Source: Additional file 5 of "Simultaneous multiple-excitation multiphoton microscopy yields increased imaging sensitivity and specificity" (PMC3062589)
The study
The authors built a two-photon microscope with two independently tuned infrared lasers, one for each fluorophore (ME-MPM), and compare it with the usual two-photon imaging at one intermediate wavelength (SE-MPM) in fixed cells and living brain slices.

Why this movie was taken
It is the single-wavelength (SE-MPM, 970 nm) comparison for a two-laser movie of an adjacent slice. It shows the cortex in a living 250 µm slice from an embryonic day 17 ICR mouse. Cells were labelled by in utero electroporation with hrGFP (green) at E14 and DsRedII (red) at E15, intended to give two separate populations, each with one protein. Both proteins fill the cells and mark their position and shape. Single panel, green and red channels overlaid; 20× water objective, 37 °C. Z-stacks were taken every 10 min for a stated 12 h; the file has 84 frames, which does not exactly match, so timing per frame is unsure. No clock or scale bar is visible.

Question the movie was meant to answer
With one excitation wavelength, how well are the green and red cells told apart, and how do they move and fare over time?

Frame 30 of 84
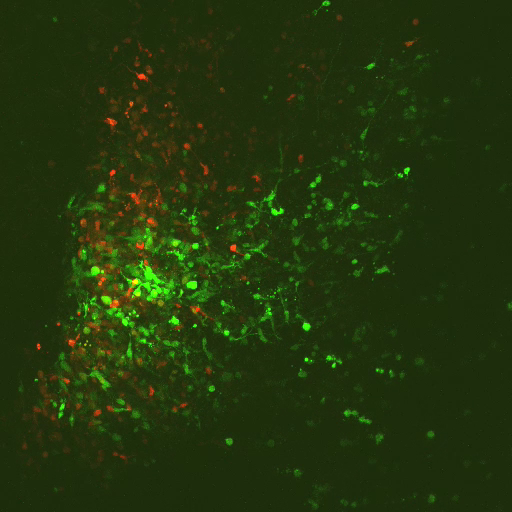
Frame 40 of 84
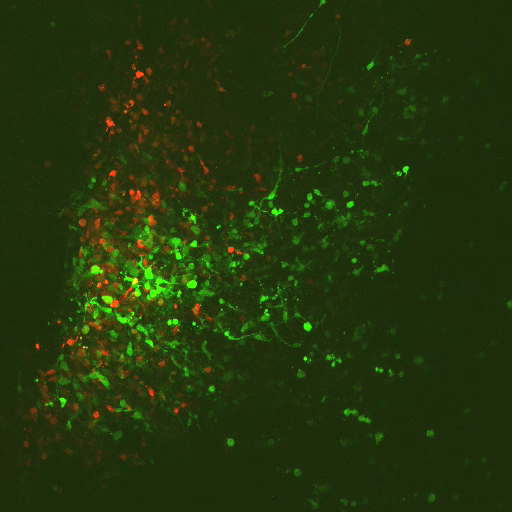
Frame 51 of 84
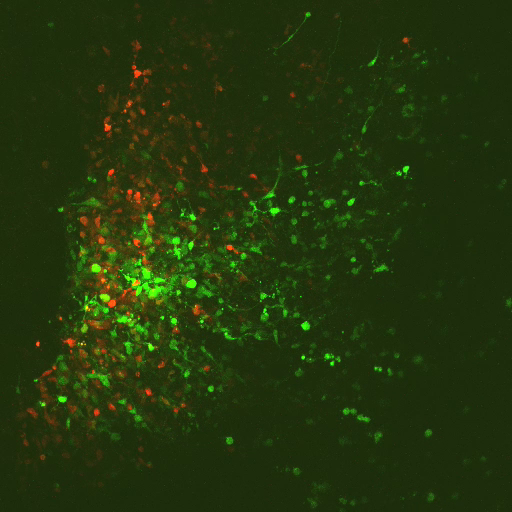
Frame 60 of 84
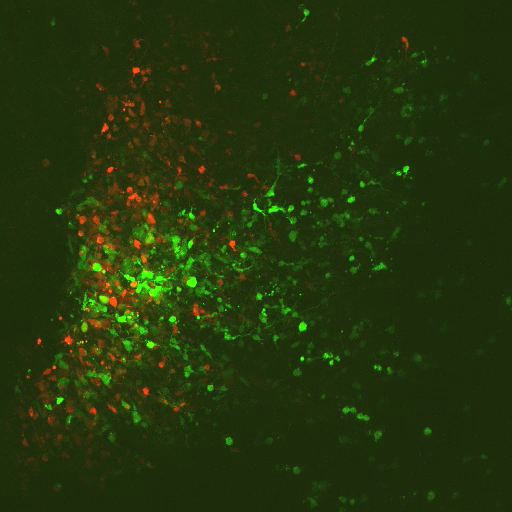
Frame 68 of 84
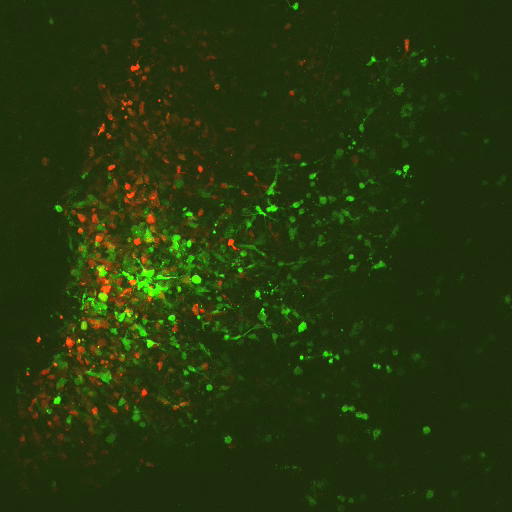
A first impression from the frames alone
A neuron makes a swelling, leaps inward into it, retracts, then leaves on a new side. Seen: the neuron extends an inward process to about ten soma widths, and a swelling runs about three soma widths along it. The soma then leaps to the swelling within about two frames and stays put while the process collapses by frame 60. It moves off from another side by frame 63. Established: a swelling ahead of the soma precedes nuclear translocation in other migrating neurons. Inference: the direction is obliquely back toward the presumed ventricular side, and one full saltatory step is followed by complete repolarisation. This suggests that a committed leap does not fix polarity. It could be a tangentially migrating interneuron, but hrGFP delivery at the ventricular surface makes a multipolar projection neuron also possible.

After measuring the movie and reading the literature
A wandering neuron leaps, then re-aims
One bright nerve cell at the edge of a brain slice jumped its body into a swelling on its long arm, barely moved for about three hours, drew the arm back in and left in a direction about 80 degrees different, which is a course change already described for migrating neurons.

What cannot be tested comes first: there is one cell, one leap and one turn, only a projection, no centrosome, nuclear or cell-type label, and the soma touches the image edge for long stretches. The companion movie gives 0 of 1 repeats of the full sequence, under a weak screen.

Within those limits the event is there. Frames 1-7 are copies of 78-84, so true time runs from frame 8, and the window is continuous. From about frame 30 the cell grows one long process down-left. A swelling moves out along it and parks 17-18 px ahead of the soma in frames 37-40. In one frame (40 to 41) the soma moves 16.8 px, about three soma widths, to that position, with a stretched body and a trailing remnant. Drift then is about 0.1 px.

For the next 18 frames there is no further leap. The soma is not perfectly still: about 4 px of slow leftward creep is left after drift. The process shortens, regrows and carries further swellings before it is withdrawn in frames 58-62. From frame 56 to 62 the process loses about 3000 intensity units and the soma gains about 2900, with the total within about 3% of its mean. This favours withdrawal into the cell over loss from the volume, although the total dips by up to a quarter at frames 63-66. A new process appears on the soma at frame 60, and by frame 63 the soma has moved 11.5 px along it, 84 degrees from the leap.

The first reading needs correcting. This is a turn, not a reversal. If the ventricle is on the left, the leap is mostly tangential (62 degrees from inward) and the exit is the more inward move (22 degrees). Earlier frames suggest previous changes of polarity, but clipping and a tracker that switches between two blobs leave this unproven.

That a leap does not fix polarity holds for this cell and is not new. The nearest paper, PMC10695954, states that interneurons can grow new branches from the soma or swelling, choose one and retract the old process, with drastic turns. PMC11412908 counts reversals in control interneurons; PMC7642122 describes the swelling-then-translocation cycle; multipolar neurons also wander. What remains is the timing in one cell. Cell type and cause are untested; photodamage may contribute.

The source passages read do not describe the cell, and Figure 4c appears to crop it out. It is a clear single example of known behaviour, so interest is low.

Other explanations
1) Two cells exchanging places at frames 40-42: about 5%. For: soma at the image edge before the leap. Against: edge soma vanishes in the same frame that a stretched body appears, with a trailing remnant.
2) Process tilting or drifting out of the z-stack: about 8%. For: only a projection is available, and the total dips by up to a quarter at frames 63-66. Against: the dip comes after the process is gone, and during its loss (56-62) the total stays within about 3% of its mean while the soma gains what the process loses.
The following concern identity or cause and overlap with the main reading:
3) Multipolar projection neuron exploring: about 40%. For: targeting, several short processes. Against: long single process, distant swelling, fast leap.
4) Photodamage or slice decline contributing to the withdrawal: about 25%, untested. For: authors report compromised movement in this movie; other green processes look beaded by the end; this process itself carries several swellings. Against: the cell then makes a new process and moves.
5) Splice or reversed play: under 2%. The copied block lies outside the window, and early and late Fig. 4c panels resemble early and late frames in this order, by eye.

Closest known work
Nearest, PMC10695954 (opened): states that new branches form from the soma/swelling of migrating interneurons, one is selected as new leading process, the former leading process retracts, and drastic direction changes including reversals follow. Same: the repolarisation mode and swelling-then-nucleus step. Differs: MGE interneurons in co-culture rather than an unidentified cell in an electroporated slice. Left as new: only the order and timing in one cell (long pause with further swelling movement before the turn).
PMC11412908 (opened): control MGE interneurons show frequent brief polarity reversals in co-culture; reversals also counted in slices.
PMC7642122 (opened): swelling then soma translocation into it, mean 14.9 um; 10-min frames used. Turn after a leap is not its focus.
PMC5532600 (opened): review of dilation and swelling in the two neuron classes.
PMC4231986 (opened): review; multipolar cells extend and retract processes and move in all directions.
PMC9774038 (opened): interneuron trajectories in E17.5 slices.
PMC3236753 (opened): multidirectional interneuron migration in living neonatal mice.
Martini 2009, Bellion 2005 and Yanagida 2012 seen only as citations.

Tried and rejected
Drift or stage jump as cause of the leap: rejected, about 0.1 px over 40-42. Repeated frames in the window: rejected; copies are frames 1-7 only. Saturation: none in frames 40-68, single pixels at 69, 71, 72. Loss from the imaged volume as cause of the collapse: disfavoured, not excluded. Two-cell swap: disfavoured, not excluded. 'Full reversal': rejected, the turn is 83-84 deg. 'Soma wholly still during the pause': rejected, slow creep of about 4 px beyond drift.
Systematic tracking for more cases: isolated tracks only (main 12 green, 9 red; S4 20 green, 8 red). Main maximum step 5.8 px; S4 green 8.2; S4 red 21.6 and 16.6. The 21.6 px step was not inspected and may be a link error. The screen did not recover the target cell, which is lost at the edge, so its negatives do not count.

